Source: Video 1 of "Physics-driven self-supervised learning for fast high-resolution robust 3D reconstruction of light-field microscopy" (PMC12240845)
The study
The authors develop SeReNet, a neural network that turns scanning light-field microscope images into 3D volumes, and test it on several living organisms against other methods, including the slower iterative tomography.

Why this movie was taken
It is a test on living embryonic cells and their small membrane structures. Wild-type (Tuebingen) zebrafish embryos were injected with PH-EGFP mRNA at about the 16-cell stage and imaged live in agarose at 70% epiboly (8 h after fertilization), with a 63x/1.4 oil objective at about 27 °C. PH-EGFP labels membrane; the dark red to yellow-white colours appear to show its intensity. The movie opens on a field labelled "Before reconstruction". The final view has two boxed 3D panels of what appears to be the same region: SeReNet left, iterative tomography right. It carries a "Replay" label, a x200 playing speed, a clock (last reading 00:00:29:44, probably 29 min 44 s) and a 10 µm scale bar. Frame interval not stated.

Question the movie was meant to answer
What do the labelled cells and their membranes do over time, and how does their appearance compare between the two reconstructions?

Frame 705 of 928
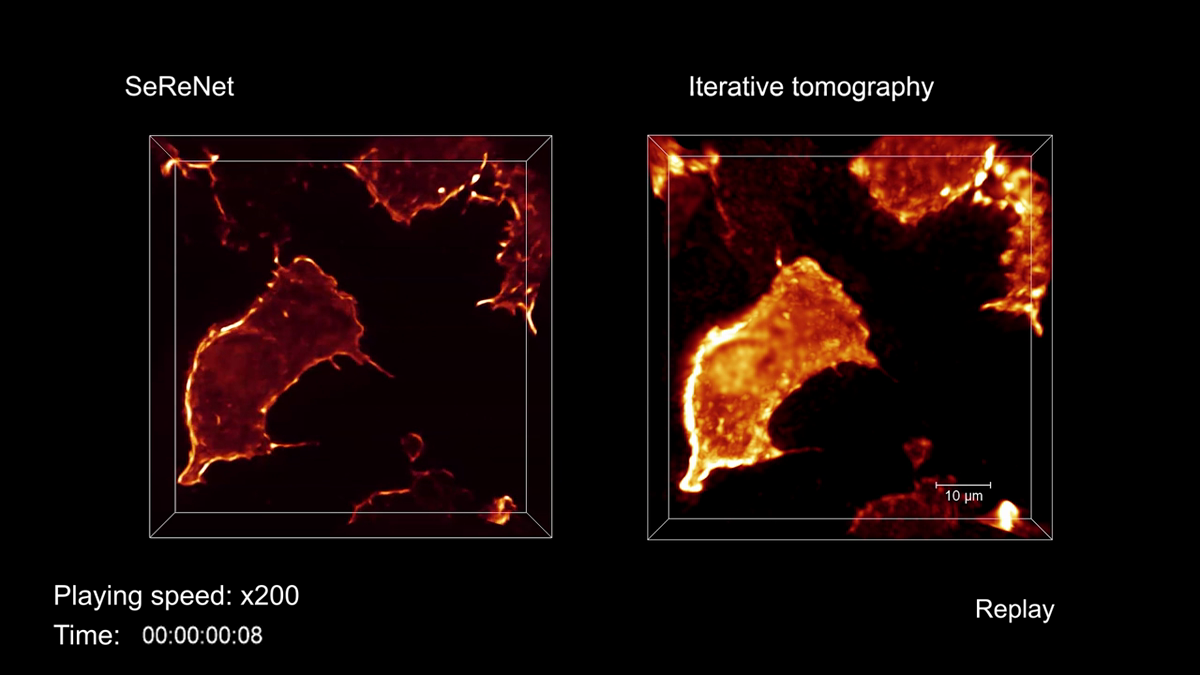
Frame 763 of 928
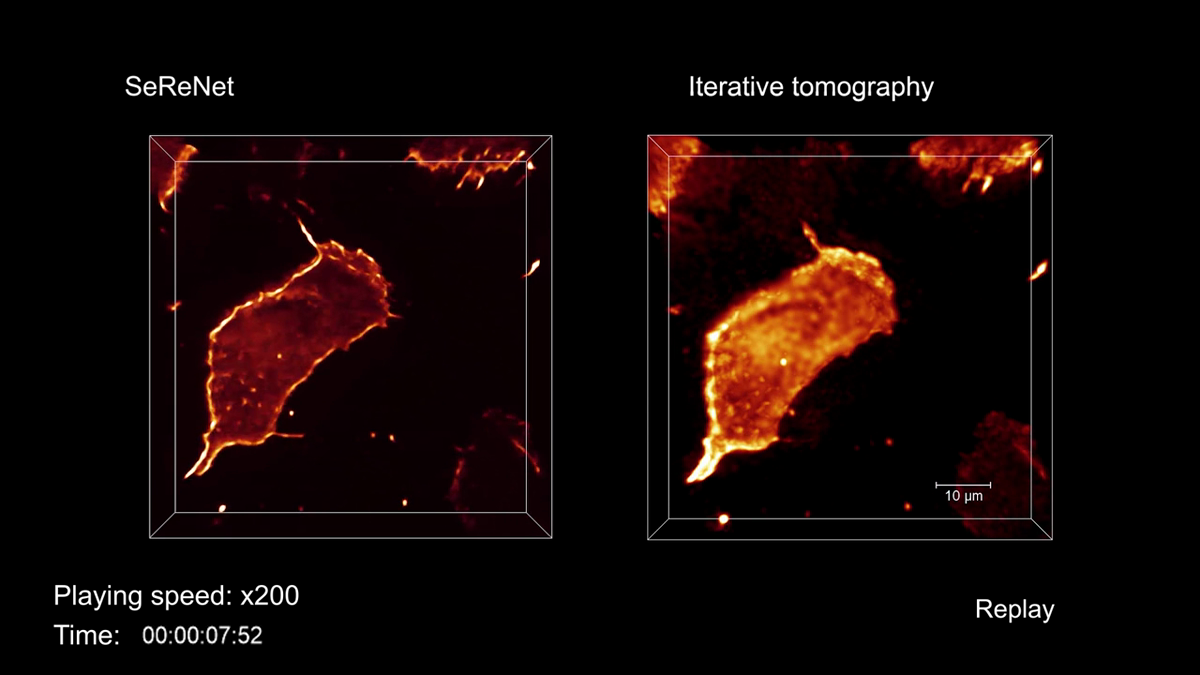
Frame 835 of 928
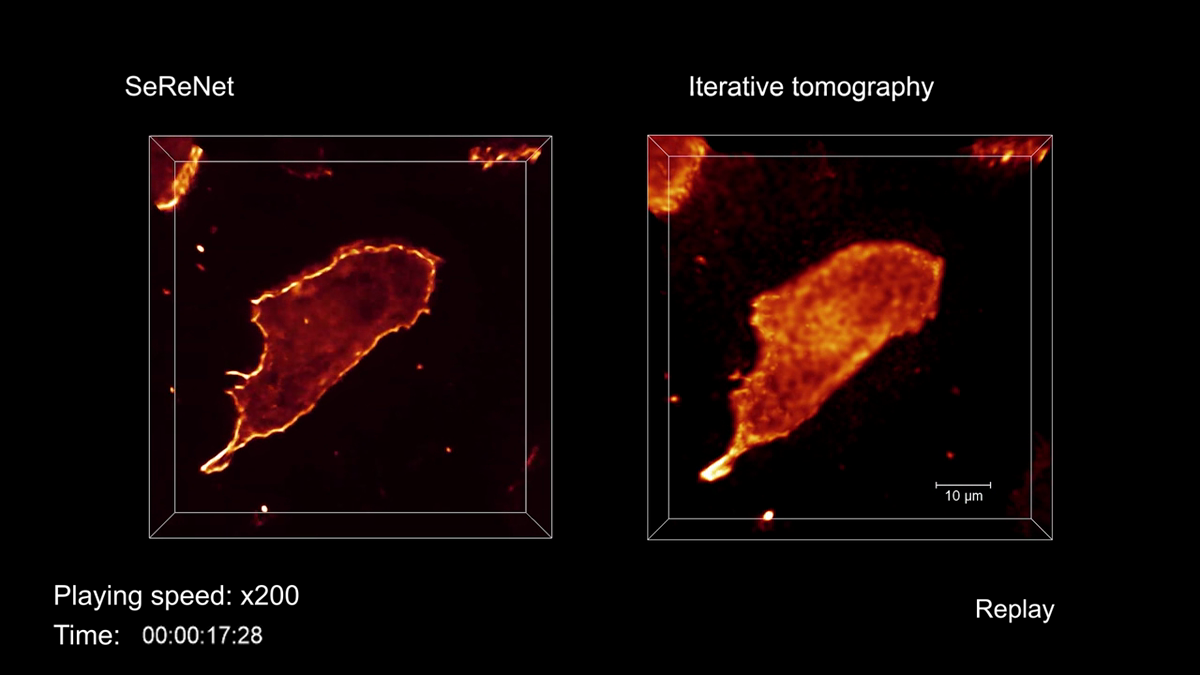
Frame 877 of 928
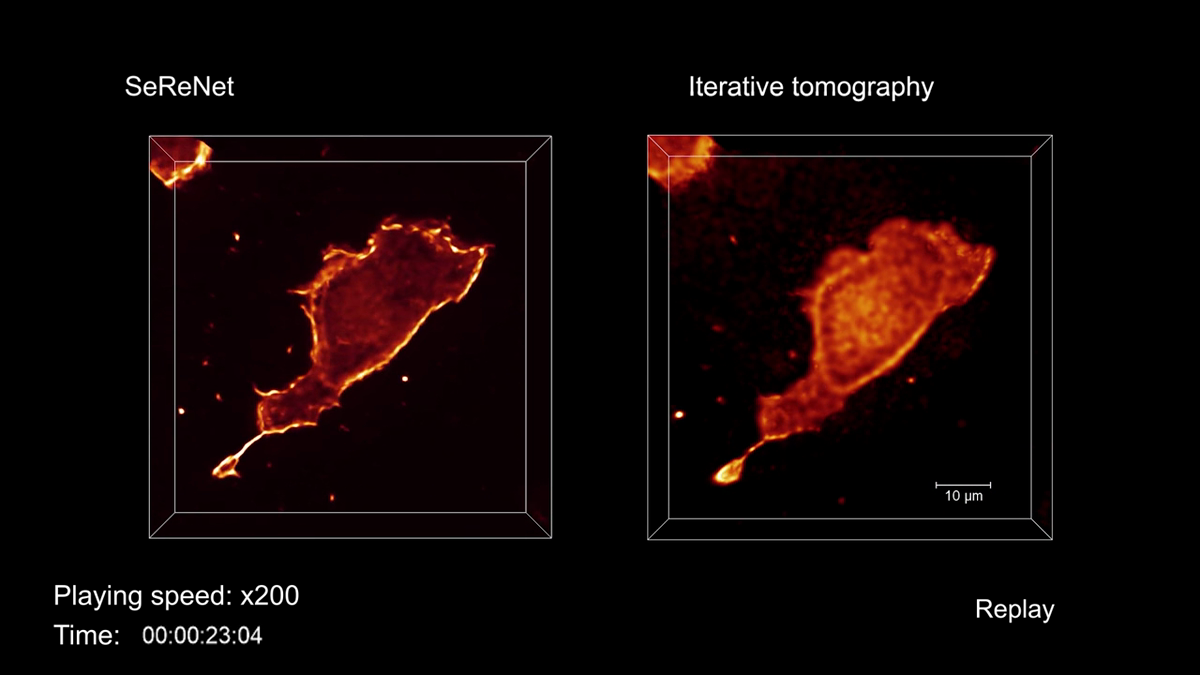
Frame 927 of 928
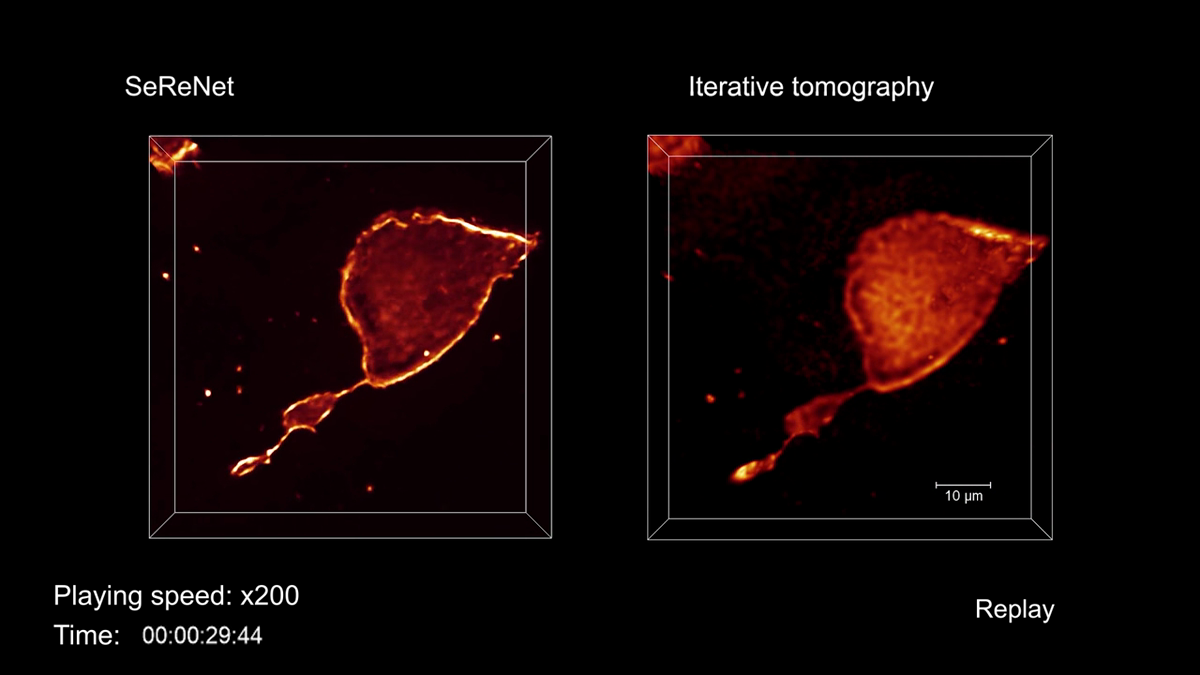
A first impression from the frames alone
The labelled migrasome forms as a remnant of the cell's foot, not as a swelling on an existing thin fibre. Seen: a broad two-edged foot narrows to a double-edged strand. The strand collapses to a thread on the body side, leaving a closed PH-EGFP loop about 5 µm long and 2 µm wide that stays attached. Known: migrasomes are usually described as vesicles that swell on retraction fibres, mostly about 0.5-3 µm across. Inference: this may be a different route, in which a whole adhesive foot is pinched into an end compartment. Alternatively it is an ordinary retracting tail that only resembles a migrasome.

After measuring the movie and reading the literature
Labelled migrasome starts as a pinched-off cell foot
In the one fish-embryo cell filmed, the bulb labelled a migrasome was already there, at nearly full width, as the end of the cell's rear foot before the stalk behind it thinned to a thread.

What could not be tested comes first. No Tspan4, integrin or cytosolic marker was imaged, no second cell is followed, drift was not controlled, and z blur prevents a true volume. The count is 1 of 1 labelled terminal bulbs, in one cell of one embryo.

A migrasome is usually described as a vesicle that swells on a thin retraction fibre behind a moving cell. The first reader proposed that this bulb was instead the leftover end of the cell's rear foot.

The pixels support that sequence. The cell first ends in a broad foot, which narrows to a two-edged strand. Between about 900 and 1,100 s the strand loses its gap: 4.4-5.5 µm behind the tip, outer width falls from 15.5 to 5.5 px (55 px = 10 µm), while the end compartment stays at 14.5-16 px (2.6-2.9 µm). Tomography of the same light shows the same collapse (17 to 8 to 5 px). In both, the strand nearer the body is still 11.5 px wide at 960-1,050 s, so the pinch starts beside the bulb, not at the body as first written.

Some measurements go the other way. Compartment area rises during the pinch, 9% in SeReNet and 19% in tomography, then falls back. Its SeReNet width had risen from 13 to 16 px since 200-400 s. Both rises happen on a strand that is not yet a bare thread, and there is no net growth afterwards, but slight swelling is not excluded. SeReNet shows the collapse running toward the body at 5 of 5 positions; tomography does not confirm that order. The tip creeps about 9 µm, so anchoring is not shown. SeReNet also shows an open tip for a time, which leaves a small chance of two fibres closing together.

One thin lateral fibre of the same cell carries small beads, so swellings on a thread can be seen when present. No bare thread was seen before the labelled bulb. I put the foot-remnant reading of its shape at about 80%. Whether it is a migrasome is open: it is about 4.5 µm long, above the usual 0.5-3 µm, and never detaches.

The paper has part of this. It reports two migrasomes formed 'in different ways', but Fig. 3a and Supplementary Fig. 19 begin at 1,375 s, after the stalk collapsed. What is left as new is the earlier foot stage and its order. The nearest concept is 'released cell fragments'. Other movies could not repeat it. I judge it a sound single observation and a new case of a known kind; the cause and the identity are untested.

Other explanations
(a) Swelling on an existing thin fibre (textbook route): about 8%. For: the small width and area rises above. Against: no bare thread precedes the bulb in the frames viewed, and the rises occur on a broad two-edged strand. 
(b) Ordinary retracting tail only called a migrasome by the authors: about 50%, compatible with the best explanation. For: PH-EGFP alone does not identify a migrasome, the bulb is about 4.5 µm long (review range 0.5-3 µm), still attached and slimming at the end. Against: the authors' label; its place at the end of a thread. 
(c) Two parallel fibres with extracellular gap that close together: about 8%. For: SeReNet shows two bright edges and an open tip in frames 745-817. Against: tomography shows a filled, closed end, though its blur could fill a gap; frame 705 shows a closed foot continuous with the cell. 
(d) SeReNet artefact: under 5% for the pinch, since tomography shows it; the exact zip order could be one. 
(e) Ribbon turning edge-on so that it looks like a thread: about 10%. Against: the bulb beside it keeps its width. Not excluded, because of z blur.

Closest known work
Nearest: PMC12240845 (source, opened): same bulb, one of two migrasomes formed 'in different ways'. New here: the foot stage, and widths and areas showing that the bulb precedes the thread. 
PMC11081009 (opened): argues retraction fibre-migrasome complexes are 'released cell fragments' as described by Mayer et al. 2004 in melanoma cells (not opened); nearest concept to a pinched tail; no sequence like this measured there. 
PMC9950420 (opened): local swelling of retraction fibres, then TSPAN4 recruitment, 252 migrasomes followed in cultured cells; differs, as no fibre precedes the bulb here. 
PMC11473597 (opened): review, 0.5-3 µm at tips or junctions of fibres, pearling then expansion, anchored formation sites, zebrafish mesendoderm. Same: end position. Differs: order of events and size. 
PMC7617726 (opened): fibres about 100 nm, local swelling; differs likewise. 
PMC10397319 (opened): PLCgamma-PH-GFP arrives at migrasomes before TSPAN4; a PH signal is compatible with, not proof of, a migrasome. 
PMC11994454 (opened): light-field imaging of migrasomes and retractosomes in mouse; no foot route in the passages read. 
PMC12887596 (abstract only): Dictyostelium migrasomes on retraction fibres.

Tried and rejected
First automated segmentation latched onto box edges and was discarded. Early scale-bar searches found only text and box lines; the true bar was found in a check. A tomography crop missed the bulb and was redone. Contrast case: one thin lateral fibre (1 fibre) carries small bright beads at replay 168-360 s, so small swellings on a thread are visible when present; viewed, not measured or tracked. Side views are frozen at 22:55 and too blurred in z for volume. Display intensity was not used as amount, as colours saturate. Withdrawn from my first report: that the area does not grow at any stage, and that zipping toward the body is established.

